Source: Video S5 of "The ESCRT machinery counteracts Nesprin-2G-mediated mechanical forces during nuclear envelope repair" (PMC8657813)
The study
The authors study BROX, a Bro1-domain protein that binds ESCRT-III, and the integrity of the nuclear envelope in cultured human cells, using live imaging of cells whose nuclei are mechanically stressed.

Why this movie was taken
It compares wild-type BROX with L350A, in which one exposed residue is changed to alanine. HT1080 cells co-express mCherry-NLS and siRNA-resistant GFP-L-BROX (GFP joined by a flexible linker), in place of endogenous BROX, and move through silicone microchannels with 4 µm constrictions. GFP (green) reports BROX; mCherry-NLS (red) is nuclear when the envelope is intact, and its cytoplasmic signal reports rupture; Hoechst marks DNA (presumably the blue/purple; colours are not keyed in the frames). The clips appear to run one after the other, with a title card first: WT, then L350A. Spinning disk confocal, 60x; the methods give a z-series (1.5 µm steps) every 5 min. No clock is seen in the frames supplied. Scale bar 10 µm.

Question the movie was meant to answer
Where are GFP-BROX and mCherry-NLS as the cell passes the constriction, does this change over time, and do the two versions of BROX differ?

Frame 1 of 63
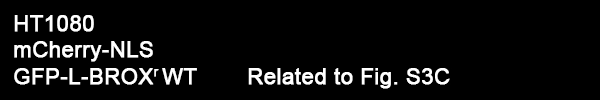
When an HT1080 fibrosarcoma cell migrates through a 4 µm gap, its nucleus, the largest and stiffest organelle, must deform, and the strain can tear the nuclear envelope. An intact envelope with working import keeps mCherry-NLS concentrated in the nucleus. A tear lets it spill into the cytoplasm, and resealing lets import gather it back, so its distribution reports both rupture and recovery.

In other work, BAF binds DNA exposed at ruptures and helps recruit membrane proteins, while LEM2 and CHMP7 help assemble ESCRT-III, which helps close the hole. BROX binds the ESCRT-III subunit CHMP4 through its Bro1 domain. It has also been linked to turnover of the LINC-complex protein Nesprin-2G, which would relieve actin-borne force on the damaged envelope.

GFP-BROX, replacing the endogenous protein, will show whether BROX gathers at a damaged site and when, relative to mCherry leakage. Comparing wild type with L350A tests whether that exposed residue matters for recruitment; the background does not say which contact it serves.

No cell is visible yet: this title card only identifies the first clip as wild-type, siRNA-resistant BROX. Envelope integrity, nuclear position and BROX's starting distribution are therefore still unknown.

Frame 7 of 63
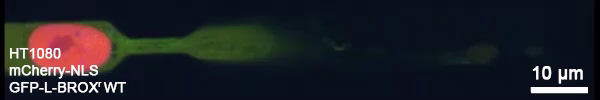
The cell has sent its front through the constriction while its nucleus still waits at the entrance: a thin neck of cytoplasm fills the gap and widens into a leading protrusion beyond it. Cytoplasm can flow and reshape easily, whereas the nucleus, still a smooth oval wider than the gap, must be squeezed to follow. Actomyosin pulling from the front or contracting behind would probably supply that force, though neither is labelled here.

The envelope appears intact. mCherry-NLS is concentrated in the nucleus with a sharp edge and no obvious signal in the neck or protrusion; the dimmer patch inside is probably a nucleolus, rather than a leak. Wild-type BROX is spread through the cytoplasm, with no bright focus or rim at the nuclear edge. That fits a soluble pool awaiting a damage signal, and gives the baseline for judging later recruitment. The strong mCherry overlay could hide a weak pool inside the nucleus.

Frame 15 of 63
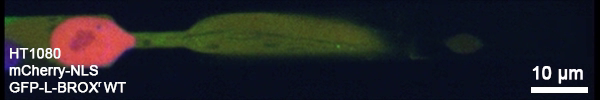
The nucleus has begun to enter the constriction. It first moved up to the entrance largely as a rounded body, then its front drew out into a blunt nose pointing into the neck, while the rear stayed broad. Meanwhile the leading protrusion grew much farther than the nucleus advanced, as expected if the stiff nucleus is what limits passage. Traction from this protrusion, or contraction behind the nucleus, probably drives the squeeze. The tip is now the most sharply curved part of the envelope and, from work on other confined cells, a likely place for rupture.

There is no clear rupture yet. mCherry-NLS remains strongly nuclear and sharply bounded, even at the nose. The protrusion has a slightly warmer tint, which could be weak mCherry or simply overlay contrast, so a minor leak cannot be excluded. Wild-type BROX remains diffuse, with no focus at the nuclear tip; the few tiny spots far forward in the protrusion are away from the envelope. Deformation so far has therefore not visibly recruited BROX.

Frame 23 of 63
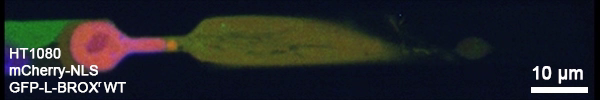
The nucleus is now being forced into the gap, and its envelope has bulged and is starting to leak at or near the leading tip. The nose crept forward at first, then lengthened quickly into a finger filling the channel, while the rear body shrank as nuclear contents moved forward. Just ahead of that finger a small round bulge has appeared, rich in mCherry-NLS but with little Hoechst tint. It is probably a chromatin-poor bleb, where pressure pushes nucleoplasm and membrane out through a weakened lamina; in other confined cells such blebs often precede rupture.

The leak coincides with the bleb. Nuclear mCherry had been almost steady through most of this squeeze; in the last frame it drops by about a tenth while the cytoplasm brightens by about a seventh, the paired change expected when reporter escapes. The nucleus still holds about twice the cytoplasmic level, so the opening is small or very recent. The bulge's yellower tint could reflect some BROX there, or overlapping cytoplasmic GFP and missing Hoechst. Wild-type BROX still forms no distinct focus at the envelope, so any recruitment lags behind the first leakage.

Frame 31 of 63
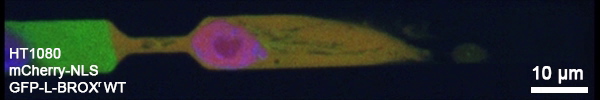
The nuclear envelope has torn wide open at its leading tip, recruited BROX there briefly, and begun to recover. The bleb collapsed first, and over the next acquisitions the nucleus lost all its mCherry-NLS enrichment while the cytoplasm brightened, leaving Hoechst dominant. Wild-type BROX formed bright foci exactly at the tip while nuclear mCherry was still falling, about two acquisitions after the first leak. The foci peaked as the nucleus reached its lowest mCherry, spread into a small ring, and faded to faint specks. That timing and place fit BROX bound to CHMP4 in ESCRT-III assembling at the hole. Recruitment is local and short-lived, about three acquisitions, or 10–15 minutes if each frame is one acquisition.

As BROX dispersed, a new mCherry-rich, Hoechst-poor bulge swelled at the tip. Holding more mCherry than the nuclear body beside it suggests that its membrane was closed. It vanished by the next acquisition, when nuclear mCherry dipped slightly, so a brief second leak is likely. The rear of the nucleus then slipped through quickly, moving about 9 µm between two acquisitions, and the nucleus rounded up while regaining mCherry to about 1.4 times the cytoplasm. A small Hoechst-positive knob at the tip is probably herniated chromatin.

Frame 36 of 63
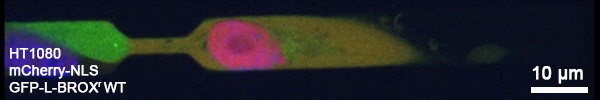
The nucleus is now refilling with mCherry-NLS, which means its envelope is closed well enough for import to outpace any remaining leak. Nuclear mCherry climbs steadily with no visible setback, from about 1.4 to 1.9 times the cytoplasmic level over perhaps 25 minutes if each frame is one acquisition, while the cytoplasm loses some of its warm tint. A second leak when the late bulge disappeared therefore did not persist. Recovery is slow, probably because pores must re-import a whole cytoplasm's worth of reporter. It is only about half complete, since the ratio was near 3 just before the bleb formed.

The Hoechst-rich knob at the tip shrinks and gains mCherry, so the herniated chromatin is probably enclosed by membrane and relaxing now that the squeeze is over. The nucleus creeps forward only about 3 µm.

Wild-type BROX does not form bright foci at the tip again; a faint edge on the knob fades early. BROX therefore probably acts around the time of closure rather than during refilling. The bright BROX speck in the following cell lies away from that cell's nucleus.

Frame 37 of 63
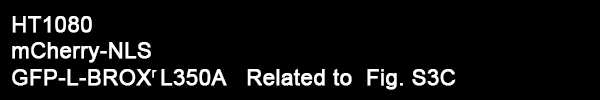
No cell is shown at this moment: a title card ends the wild-type clip and introduces cells carrying L350A BROX. The first cell is last seen with mCherry-NLS clearly enriched in its nucleus again but still present in its cytoplasm, so its envelope had resealed well enough to support import, while complete recovery was not recorded.

The comparison can now separate two ideas. If leucine 350 helps BROX bind ESCRT-III, the mutant should stay diffuse even when mCherry leaks. If it serves a later step, such as acting on Nesprin-2G, mutant foci should still form at the tear but might persist, or mCherry recovery might be slower or fail. Missing foci would be informative only if this nucleus actually ruptures and GFP-BROX is well expressed. One cell per version cannot by itself separate a mutant effect from differences in rupture size or squeezing force.

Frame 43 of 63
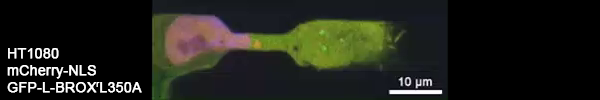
The L350A cell has reached much the same stage as the wild-type cell when its bleb appeared. Its leading protrusion is already well beyond the gap and its nucleus is wedged at the entrance, broad behind and drawn into a finger within the channel. At the finger's tip sits a small bulge rich in mCherry-NLS with little Hoechst, probably a chromatin-poor bleb pushed out through weakened lamina. Its warm tint could include some mutant BROX, but overlap with cytoplasmic GFP would look similar.

The nucleus holds only about 1.3–1.6 times the displayed mCherry of the cytoplasm, a weaker contrast than the wild-type cell showed with its bleb. The yellowish protrusion may therefore already contain leaked reporter, but display settings and overlapping GFP differ between clips, and one view of this cell cannot show whether a leak is new.

L350A BROX is clearly expressed and mostly diffuse, so the mutation has not obviously destabilised it. The bright specks in the protrusion are far from the envelope and are not repair foci. The absence of a distinct focus at the tip is not yet evidence of failed recruitment, because wild-type BROX lacked one at this stage too.

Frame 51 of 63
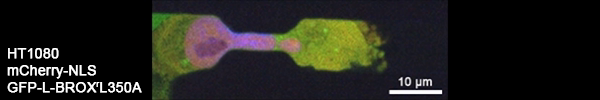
The L350A cell's nuclear envelope has ruptured, and its nucleus is slowly and unevenly regaining mCherry-NLS while still jammed in the gap. The rupture came early and fast: within one acquisition the first bleb collapsed, nuclear mCherry fell to about the cytoplasmic level, and the cytoplasm turned warmer. A larger, mCherry-rich, Hoechst-poor bulge then swelled from the tip into the space beyond the gap and persisted. Its mCherry, and more weakly that of the nuclear body, rises overall but with small setbacks, most clearly about midway. The envelope is probably closed well enough for import between brief leaks, and the cytoplasm still holds much reporter.

This rupture makes the comparison informative. L350A BROX forms no bright focus at the tip. The wild-type foci stood roughly 0.8–1 times the cytoplasmic level above their surroundings; here nothing at the tip exceeds about 0.3, no more than ordinary cytoplasmic specks, though a weak cytoplasmic patch persists beside the bulge. That favours leucine 350 mattering for recruitment, probably through ESCRT-III binding, although a very brief focus could be missed.

The nucleus advanced at first, then stalled with its broad rear behind the gap, while the cell front blebbed without advancing. Poor release of the nucleus from cytoskeletal force or weak traction could explain this, as could ordinary variation between cells.

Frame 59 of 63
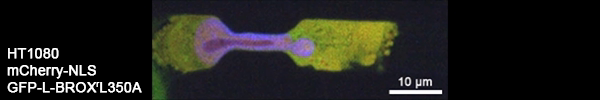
The L350A nucleus is leaking and refilling in repeated cycles. The tip bulge and nuclear body lose mCherry-NLS together within single acquisitions while the cytoplasm tends to brighten, then regain part of it one or two acquisitions later. At least three such losses occur in this interval, and the last frame shows another. The opposite changes in nucleus and cytoplasm, with Hoechst in the broad rear nearly steady, point to brief envelope openings rather than focus changes. Each partial refill means import resumes behind a closed or nearly closed envelope. The bulge meanwhile enlarges and gains Hoechst, so chromatin has probably herniated into it.

L350A BROX forms no bright, lasting focus at the tip through these losses; one small speck beside the bulge is brief. Repeated leakage could reflect weak repair, but continued squeezing alone could reopen a repaired site.

The nucleus is creeping rather than fully stalled: its dark, Hoechst-poor region, probably a nucleolus, is drawn into a rod along the channel as the rear narrows. The cell front keeps blebbing and gains only about 3 µm, consistent with contractile pressure and weak traction.

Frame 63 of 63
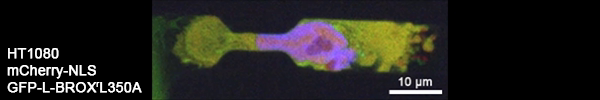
The L350A nucleus is finally being released through the gap. Its rear narrows slowly, then leaves the entrance chamber and moves into the channel, covering about 7 µm in the last acquisition, while the front swells beyond it and the rod-like, probably nucleolar region broadens again. The cell rear retracts and the blebbing front gains about 4 µm, so rear contraction probably helps push. The mutant therefore does not block passage.

Release does not bring recovery here. The leak–refill cycle continues: the tip bulge regains mCherry-NLS, loses some as the nucleus pushes forward, then partly regains it. In the last frame the bulge turns from a smooth sphere into a ragged, strongly Hoechst-rich mass. Chromatin has probably herniated further, and fresh rupture is likely, although the change of shape and focus makes mCherry hard to judge there.

L350A BROX still forms no strong focus at the tip, only small specks nearby. Together the clips support impaired recruitment, but the movie ends before this nucleus could refill, and one cell cannot establish a repair defect.

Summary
As an HT1080 cell pulls its nucleus through a 4 µm gap, the envelope can tear, spilling mCherry-NLS; closure lets import refill the nucleus. Times assume one 5-min acquisition per frame.

In the wild-type cell, the protrusion passes first (frame 7) and the nucleus enters by frame 15. A chromatin-poor bleb appears at its tip at frame 23, when mCherry first clearly leaks. Between frames 23 and 31 (about 40 min) the bleb collapses, the nucleus loses its mCherry enrichment, BROX forms foci at the tip for about 10–15 min, and the nucleus passes through. By frame 36, about 25 min later, the nucleus has refilled steadily but only about halfway.

The L350A nucleus carries a similar bleb at frame 43 and ruptures by the next acquisition without a bright BROX focus. Uneven refilling (44–51) gives way to repeated leak–refill cycles (51–62). The nucleus then moves forward, but by frame 63, about 100 min after the bleb stage, its tail is still in the channel and chromatin has probably herniated.

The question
Partly answered. Both versions of BROX start diffuse in the cytoplasm while mCherry-NLS is more concentrated in the nucleus. Wild-type BROX gathers at the nuclear tip while mCherry is still escaping (frames 25–27), then disperses, and mCherry returns (30–36). L350A BROX forms only specks no stronger than those elsewhere in the cytoplasm, despite clear rupture (43–51) and later losses (51–63). The mutation therefore seems to impair recruitment. That is consistent with leucine 350 helping ESCRT-III binding, which was not measured; CHMP4 is known to bind a hydrophobic surface on BROX's concave face (PMC3230590). In the paper's companion clips, wild-type foci are similarly brief, and L350A shows no clear focus at an unconfined nucleus that leaks. Whether repair also suffers is unclear: import resumed repeatedly in the mutant, but squeezing continued. One cell per version here, a possibly missed brief focus, and merged channels limit the comparison.

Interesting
1. The L350A nucleus leaks and refills again and again, with at least four losses after the first rupture (frames 52, 54, 57 and 59, probably also 48 and 61). Its seal may be weak, or prolonged squeezing may reopen it. The cycling is clear; its cause is not. Refilling alone does not prove ESCRT-III sealing, because blocking ESCRT-III dynamics barely changed mCherry-NLS recovery in other cells (PMC12715200). Test: image faster and measure leak frequency in many cells, matching squeezing time, or laser-wound unconfined nuclei.

2. The L350A cell takes much longer from bleb to passage, while its front blebs and gains little ground. Poor Nesprin-2G regulation might leave the nucleus tethered, or this cell may simply have high contractility and weak traction. Confidence is low. Test: compare transit times across many cells with Nesprin-2G depletion or mild myosin inhibition.

3. The L350A nucleus's Hoechst-poor region, probably a nucleolus, stretches into a rod in the channel and broadens on release (frames 51–63). It may deform and recover like a viscous condensate. The shape change is clear; its identity is not. Test: label nucleolin or fibrillarin and follow relaxation and rRNA synthesis.

